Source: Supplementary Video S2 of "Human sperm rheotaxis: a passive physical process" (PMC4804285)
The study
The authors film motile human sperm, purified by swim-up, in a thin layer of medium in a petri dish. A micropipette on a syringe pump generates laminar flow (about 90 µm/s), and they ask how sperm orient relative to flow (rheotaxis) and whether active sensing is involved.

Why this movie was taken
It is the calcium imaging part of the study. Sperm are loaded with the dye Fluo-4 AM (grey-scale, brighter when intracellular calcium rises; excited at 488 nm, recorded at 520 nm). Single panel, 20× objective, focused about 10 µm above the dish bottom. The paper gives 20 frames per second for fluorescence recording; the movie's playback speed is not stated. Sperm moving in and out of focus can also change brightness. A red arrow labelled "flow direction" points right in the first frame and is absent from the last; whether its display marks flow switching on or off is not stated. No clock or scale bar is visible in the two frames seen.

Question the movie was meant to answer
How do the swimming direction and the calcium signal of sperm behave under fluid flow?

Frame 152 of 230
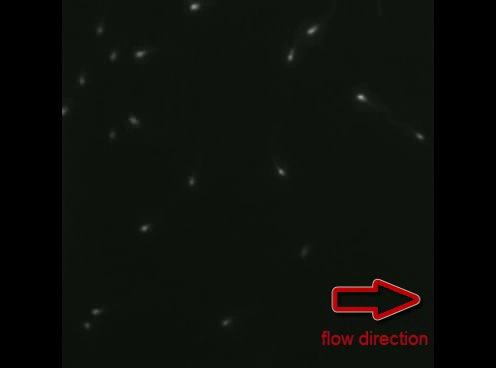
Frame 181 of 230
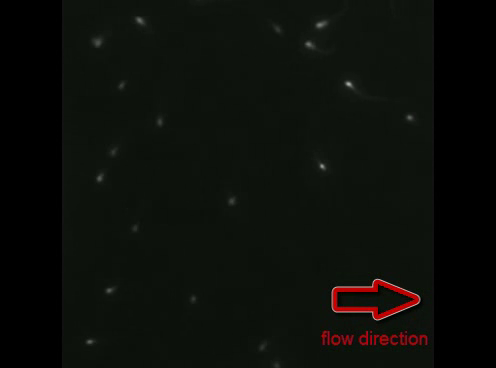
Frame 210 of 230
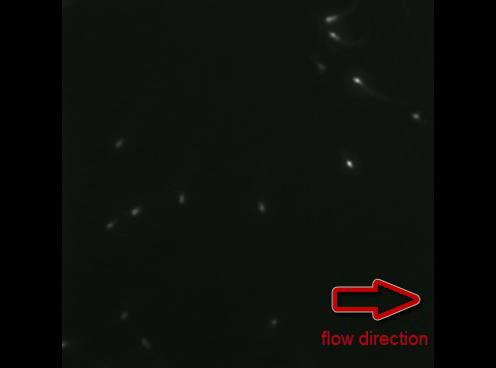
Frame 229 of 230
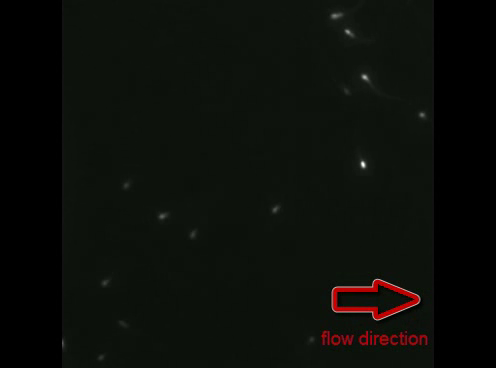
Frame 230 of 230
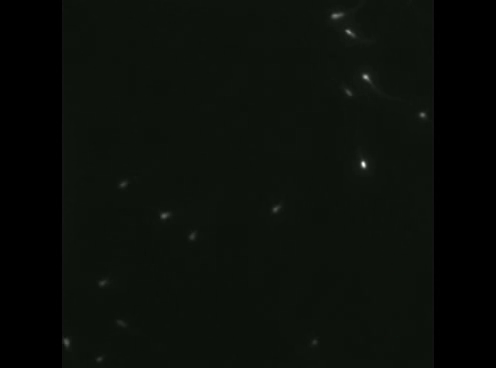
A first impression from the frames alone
One non-progressing sperm shows a slow, isolated Fluo-4 rise that ends as the brightest head in view. Seen: after this head stops rocking it brightens smoothly for about 90 frames. The notes measure peak up about 2.5-fold and total signal about 2-fold, with little change in width. Neighbouring stalled cells stay nearly level, so a lamp or gain change does not fit. Established: Fluo-4 brightens with calcium, and isolated calcium rises occur in human sperm. Inference: this is a cell-autonomous calcium rise that follows lost propulsion and does not steer a turn. It could be calcium-induced quiescence, membrane failure or the start of cell death.

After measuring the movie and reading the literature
One drifting sperm brightens while others stay level
In this calcium-dye movie 1 of 20 human sperm that could be followed alone doubles in brightness over the last 90 frames, but nothing in the movie can tell a real calcium rise from a change in the cell's depth or tilt.

What decides the question is missing: no reference dye, depth measurement or viability stain exists, so the cause cannot be settled from this movie.

Sperm loaded with Fluo-4 swim in flow running right. The first reader saw one head brighten on its own from frame 140 and inferred a calcium rise after lost propulsion.

The brightening is there. Aperture signal goes from 2534 to 5903 and the peak reaches clipping; light within 15 pixels also doubles. With a test that detects the event, 1 of 20 isolated tracks shows a sustained rise of this kind (2.30-fold); the other 19 reach at most 1.26-fold. My earlier comparison was too blunt, giving this cell only 1.13, and is withdrawn. Background, near-stationary neighbours and a fitted field map exclude lamp, gain and position.

The description needs correcting. The cell is not stalled through most of the rise: it drifts about 100 pixels downstream while slowing. It starts from its dimmest stretch. Against its own swimming level it ends only 1.5 to 1.85 times brighter, clearly above it only from about frame 206. It had also clipped at frames 125-128 and halved by frame 130.

Evidence for an optical cause: that drop reaches 1.7-fold even in the widest aperture, within about three frames, too fast for calcium clearance if playback is near real time (inference). Fast swings of at least 1.5-fold also occur in 3 of 19 other tracks, and sustained falls of that size in 6 of 19. The head core gains more than the halo, with slight narrowing.

Evidence against it: no other cell shows a sustained rise. Once the trend is removed, brightness does not follow head axis or elongation, and other cells turn 53-62 degrees with only 1.1-1.2-fold changes. In-plane turning is therefore not a general explanation; depth remains untested.

In S4, the only other calcium movie, a near-stationary cell rises about 1.7-fold, but those sperm were stimulated. S1 and S3 are brightfield.

The paper plots four cells within about 5% and ten per group; this cell is absent. All five figures and both supplementary figures were viewed. The nearest opened paper reports calcium oscillations in about a third of progesterone-treated human sperm, with rotation flicker as a known confound. What would be new is one unstimulated case under flow.

Seen: one cell's roughly twofold brightening after a turn. Untested: calcium, loss of propulsion, death. I put calcium at 47% and optics at 46%.

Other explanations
1) Depth or tilt change, about 46%. For: fast swings of 1.5x or more in 12-px light occur in this cell and 3 of 19 others, and sustained falls of 1.5x or more in 6 of 19 others, so measured light often changes by that size (some falls may be field gradient or calcium falling). Against: no other track shows a sustained rise above 1.27x; after removing the trend, brightness does not follow head axis (r 0.06 at 6 px, 0.17 at 12 px) or elongation (-0.19, 0.04); across tracks turning and light change correlate weakly (rho -0.18 to 0.43; 0.37 here), and tracks with 53 and 62 degree turns changed only 1.1-1.2x. A link to in-plane turning is therefore not supported in general; depth is untestable. 2) Membrane failure or death, about 3%, part of 'other': no marker. 3) Lamp, gain or field gradient, under 2%. 4) Overlapping second cell, under 2%: none seen. 5) Codec and clipping distort halo and final peak but do not make the rise.

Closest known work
Nearest: PMC8812456 (opened), Fluo-4 in progesterone-treated human sperm: oscillations or spikes in 12/35 free-swimming and 17/57 immobilised cells, about 1/min, with rotation flicker greater in swimming cells; it also cites oscillations in unstimulated immobilised sperm. Same: isolated head Fluo-4 rises. Left as new if it is calcium: only that one unstimulated cell did so under flow after a turn. PMC6736438 (opened, passages): behaviour switching in unstimulated human sperm with rare 'type 4' arrest likened to calcium overload; differs, no J-shaped arrest is resolved here. PMC4497595 (opened, passages): review of calcium stores and oscillations. PMC4354980 (opened, passages): rolling and transient attachment of mouse sperm, a non-calcium route to reorientation. PMC4435061 was not openable. PMC4804285 is the source.

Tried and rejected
Lamp or gain: level neighbours and background. Field gradient: 0.94x predicted. In-plane sharpening alone: total within 15 px doubles. Cell swap: linked as one cell from frame 88 to 230 (views). Time jump at the drop: others moved a median 2-5 px per unique step as at neighbouring steps. First-versus-last-third comparison withdrawn as insensitive and replaced by a check. Turning as a general cause of light change: tested and not supported. Raw correlations of brightness with axis (-0.88) and width (-0.84) in the rise are shared trends; the detrended correlations with axis and elongation are near zero. Tracking before frame 64 jumps between neighbours and was not used. Tail direction was too noisy. The spot-listing part of a check crashed. A guessed identifier opened an unrelated cancer paper and a title search did not find the intended one.

